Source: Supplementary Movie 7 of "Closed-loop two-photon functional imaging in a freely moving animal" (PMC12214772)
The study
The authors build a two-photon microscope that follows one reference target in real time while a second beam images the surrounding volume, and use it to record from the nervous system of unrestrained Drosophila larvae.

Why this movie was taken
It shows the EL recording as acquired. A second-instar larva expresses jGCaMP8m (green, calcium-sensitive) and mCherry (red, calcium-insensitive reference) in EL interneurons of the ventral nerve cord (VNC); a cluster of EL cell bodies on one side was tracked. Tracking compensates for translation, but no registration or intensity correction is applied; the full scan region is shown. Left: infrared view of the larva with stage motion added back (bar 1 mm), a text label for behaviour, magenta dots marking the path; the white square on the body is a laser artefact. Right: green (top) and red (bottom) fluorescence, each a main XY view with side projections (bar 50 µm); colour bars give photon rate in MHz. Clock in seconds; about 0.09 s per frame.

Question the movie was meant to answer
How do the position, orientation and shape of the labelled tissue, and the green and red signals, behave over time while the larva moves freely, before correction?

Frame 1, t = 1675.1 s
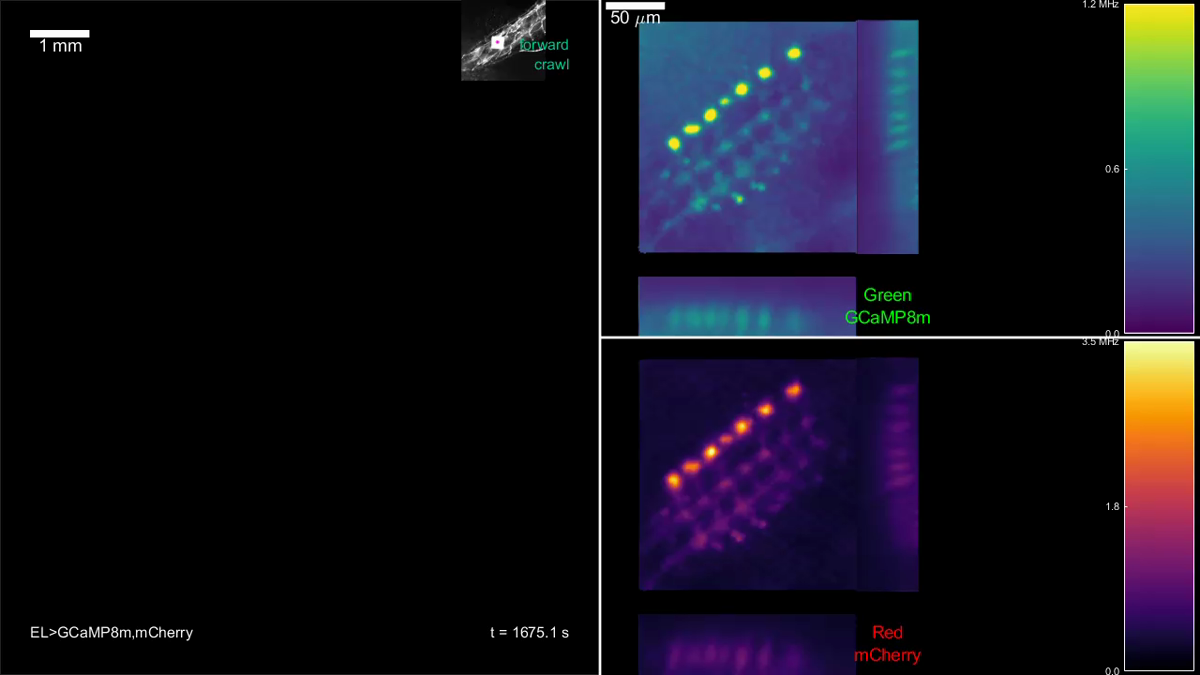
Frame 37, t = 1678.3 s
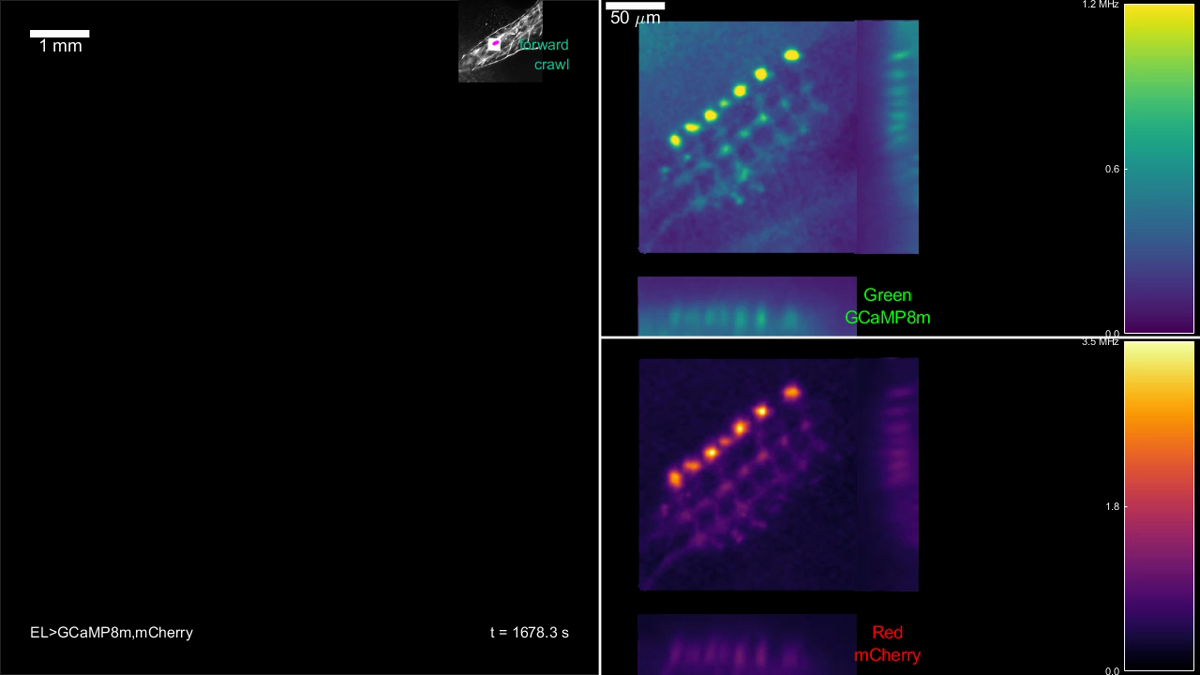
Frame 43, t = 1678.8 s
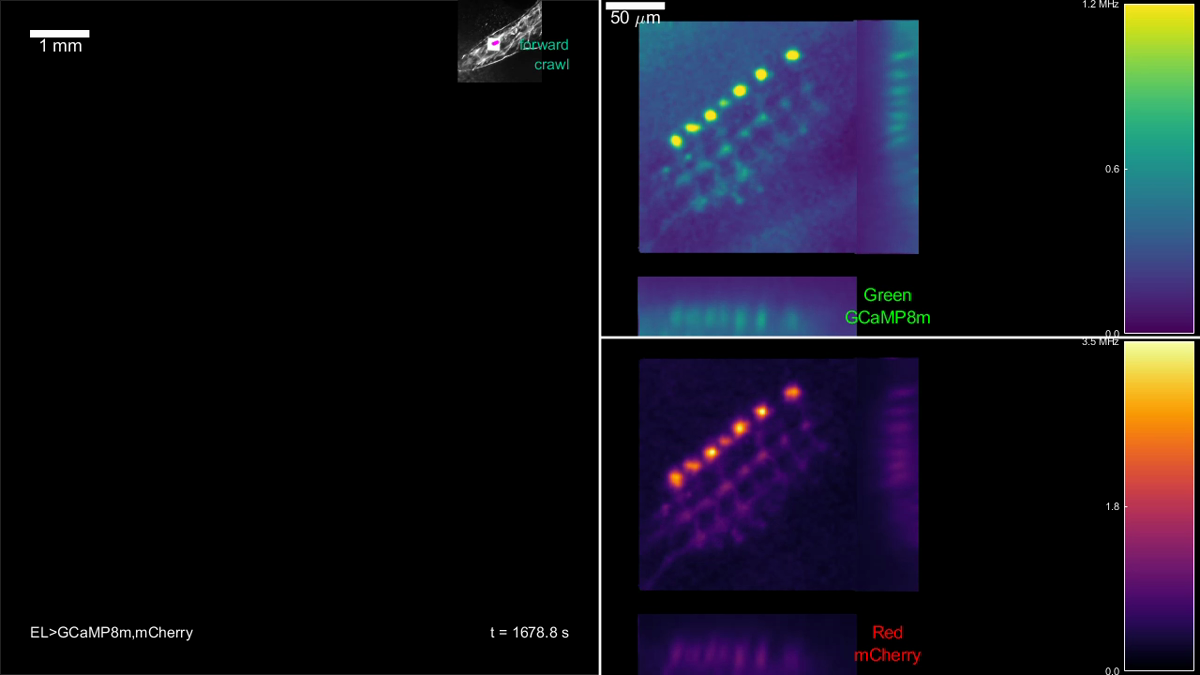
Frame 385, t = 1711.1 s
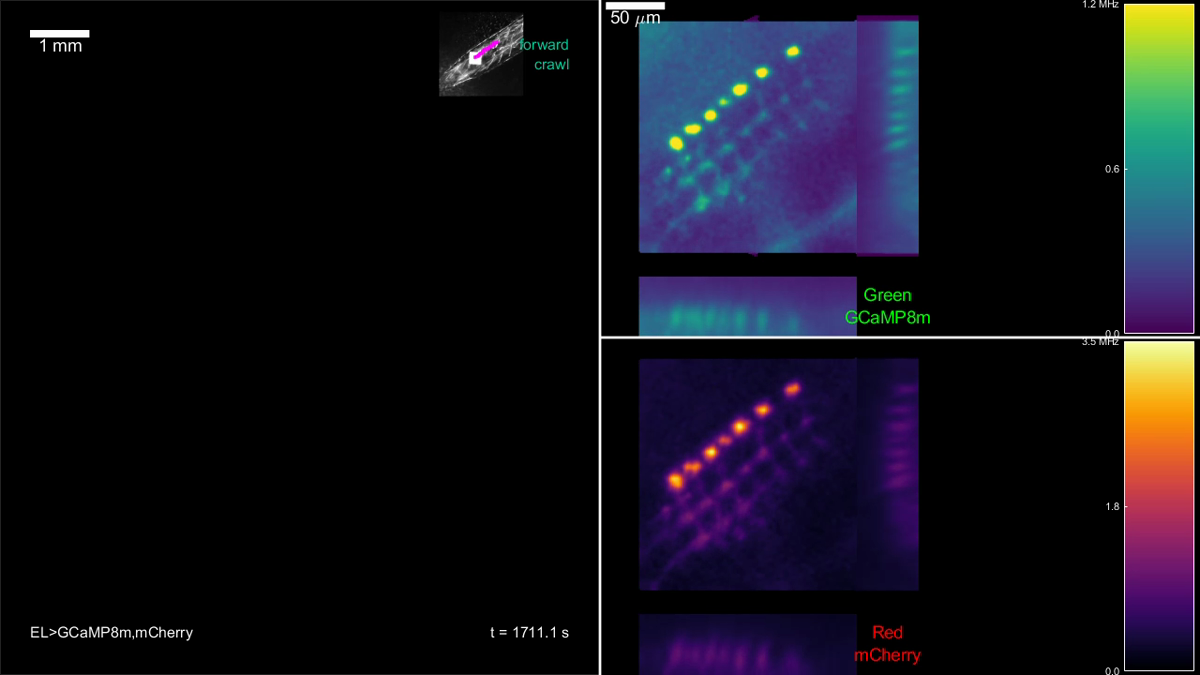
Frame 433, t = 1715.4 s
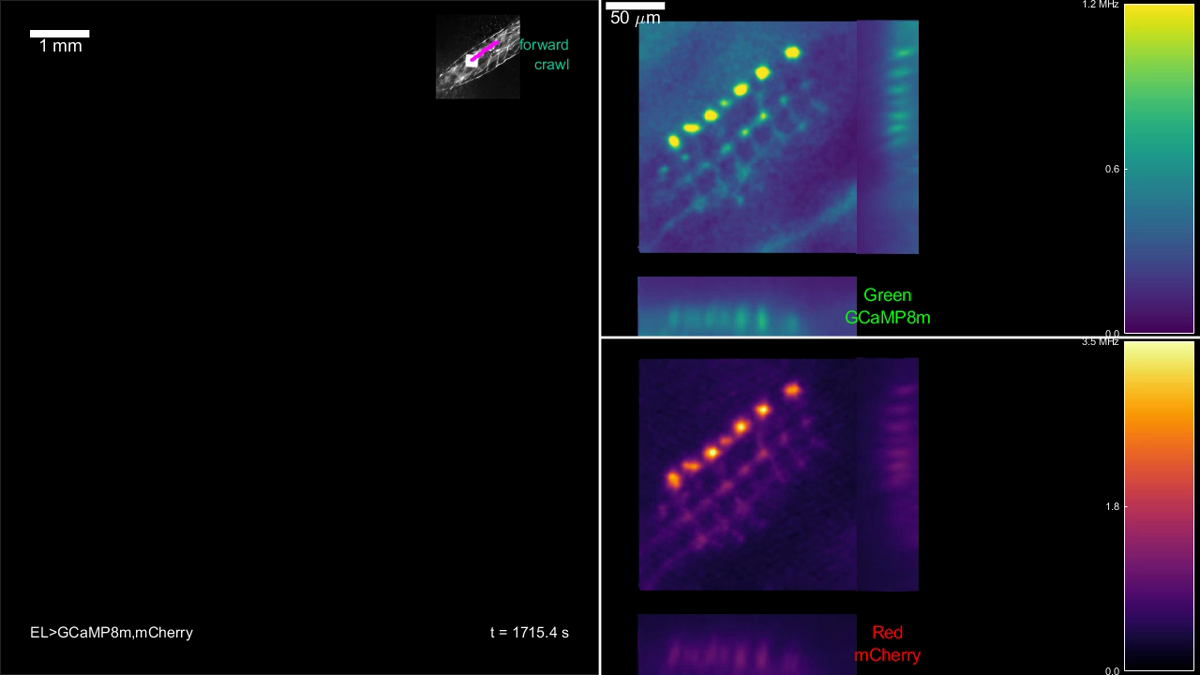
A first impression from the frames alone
Advance per EL wave grows about threefold while wave amplitude stays similar. Dividing distance by wave count in the notes gives about 0.08-0.1 mm per wave in the first 70 s, about 0.16 mm around 1790-1813 s, about 0.24 mm in the sprint and about 0.2 mm late on. Tail-side jGCaMP8m peaks stay near 1.4-1.9 times usual throughout, and at 1678 s a full wave crosses while the larva hardly advances. The EL wave therefore seems to report that a contraction cycle occurred, not how far it carried the body. One explanation (inference) is early slipping on the substrate, with normal contractions and so normal proprioceptive drive. Another is that EL waves follow the central rhythm more than its mechanical result. Amplitudes are uncorrected, so 'similar' is only approximate.

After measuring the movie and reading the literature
Nerve wave size ignores distance gained per stride
In one freely crawling fly larva, waves of activity in posture-related nerve cord neurons stayed about the same size (70 waves measured) even though the distance the animal gained per wave rose about threefold.

A crawling larva moves by a wave of contraction from tail to head. EL interneurons, wired to proprioceptors, show a matching wave in the nerve cord. The reader noticed that each wave carried this larva about three times further in its sprint than at the start, with EL waves of similar height. What follows rests on 70 waves in one larva; no other EL animal is available as a movie, tail grip is out of view and proprioceptors were not silenced, so the cause is untested.

The observation holds in the registered, intensity-corrected version of the recording. Advance per EL wave was 0.077 mm in the first 70 s, about 0.16 mm up to 1813 s, 0.245 mm in the sprint and about 0.18-0.20 mm later; the period fell from 5.2 to 2.1 s, then lengthened. Sprint over early advance is 3.18 (CI 2.46-4.29; 9 and 13 waves); the amplitude ratio is 0.94 (0.87-1.02). Over 70 waves the log-log slope is 0.00 (-0.07 to 0.06), and green alone is equally flat. Period-matched waves are flat, and artificial scaling is recovered. Against this, red fluctuation rises with advance and sparse sampling may hide a weak positive slope; the ratio baseline also rises in the sprint. Early waves cross all segments at near-normal height.

Why was early progress poor? The larva slid back at 1682, 1697 and 1721 s; the 'stationary' wave moved it 0.08 mm forward, then most was lost. One measure of anterior body swing against the brain was about 0.05 mm both early and in the sprint, but a second rose from about 0.04 to 0.053 mm, and forward excursion and posterior swing rose more. Sliding with near-normal contraction is thus only part of the answer. EL amplitude did not follow displacement here; whether it follows local strain or the central rhythm is undecided. A27h in another larva is also flat over a narrower range, so this may not be special to EL. A GFP control with the A27h driver fluctuates much less.

The paper plots all these waves (Fig. 4b, c) and counts 77 strides over 13 mm, but relates neither speed nor stride length to wave height. The nearest paper opened finds that slipping larvae gain displacement over successive strides, without neural recording. I did not find the EL relation in print.

Stride length, period and time are partly confounded in this single episode. The next test is the five GCaMP7f larvae of Fig. S4 at full rate.

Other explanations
1. EL follows the central rhythm, or an all-or-none burst per cycle, more than the mechanical result: about 35%. For: flat amplitude although forward excursion and posterior movement rise (slopes 0.69 and 0.6) and one anterior tracker rises; A27h is also flat. Against: the edge measure of anterior strain was nearly constant, so flatness does not require it; no silencing test.
2. Indicator or measurement compression hides real scaling: about 15%. For: jGCaMP8m may respond nonlinearly (established for calcium sensors in general); sampling lowers short waves by 9-16% and red fluctuation grows with advance; baseline rises in the sprint. Against: green alone, not divided by red, is flat, rho 0.00; neuropil pixels at the display ceiling are 0.03%; injected scaling of 0.25 is recovered, though this tests the analysis and not the indicator; period-matched waves are flat.
3. The ratio wave is a motion artefact: about 3%. Against: GFP control fluctuates far less, though with another driver; an artefact of brain movement should grow with larger movement.
4. Miscounted waves: under 2%. Separate posterior and anterior counts agree, and the paper counts 77 strides from motion alone.

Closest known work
Nearest opened: PMC9958210: larvae in a lubricated tube slip, then contraction and displacement rise over 40 strides while wave duration stays steady. Same: displacement per stride grows with time. Differs: no neural recording; here the period shortens. What is left as new is only the relation between EL wave amplitude and displacement per wave, in one animal.
PMC10409504 (opened): speed follows stride frequency more than stride length; no EL data found by keyword. In this one larva stride length carries about 60% of log-speed variance.
PMC6624193 (opened): proprioceptors fire with segment contraction; event amplitudes vary and were normalised, so amplitude against stride length was not tested in the passages read.
PMC8856706 (opened): ELs give small signals during self-movement in non-crawling larvae and are wired to proprioceptors; no stride relation in the passages read.
PMC4637366 (abstract only): fictive waves in the isolated CNS keep phase though about 10 times slower; not EL.
Heckscher 2015 (Neuron), cited by these papers, did not come up in search and was not read.

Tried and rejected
Uncorrected Movie 7 amplitudes: replaced by corrected Movie 6. First infrared kymograph script failed, rerun as a check. The broad head-patch tracker jumped near 1913 s and was dominated by fixed outlines; followed by edge and gradient trackers, which disagree in part (both reported). Partial early waves: rejected. Wrong wave count: rejected. GFP stride-by-stride regression failed, because only one cycle passed the wave detector. Square positions after about 1918 s are unreliable under the text label and were excluded.

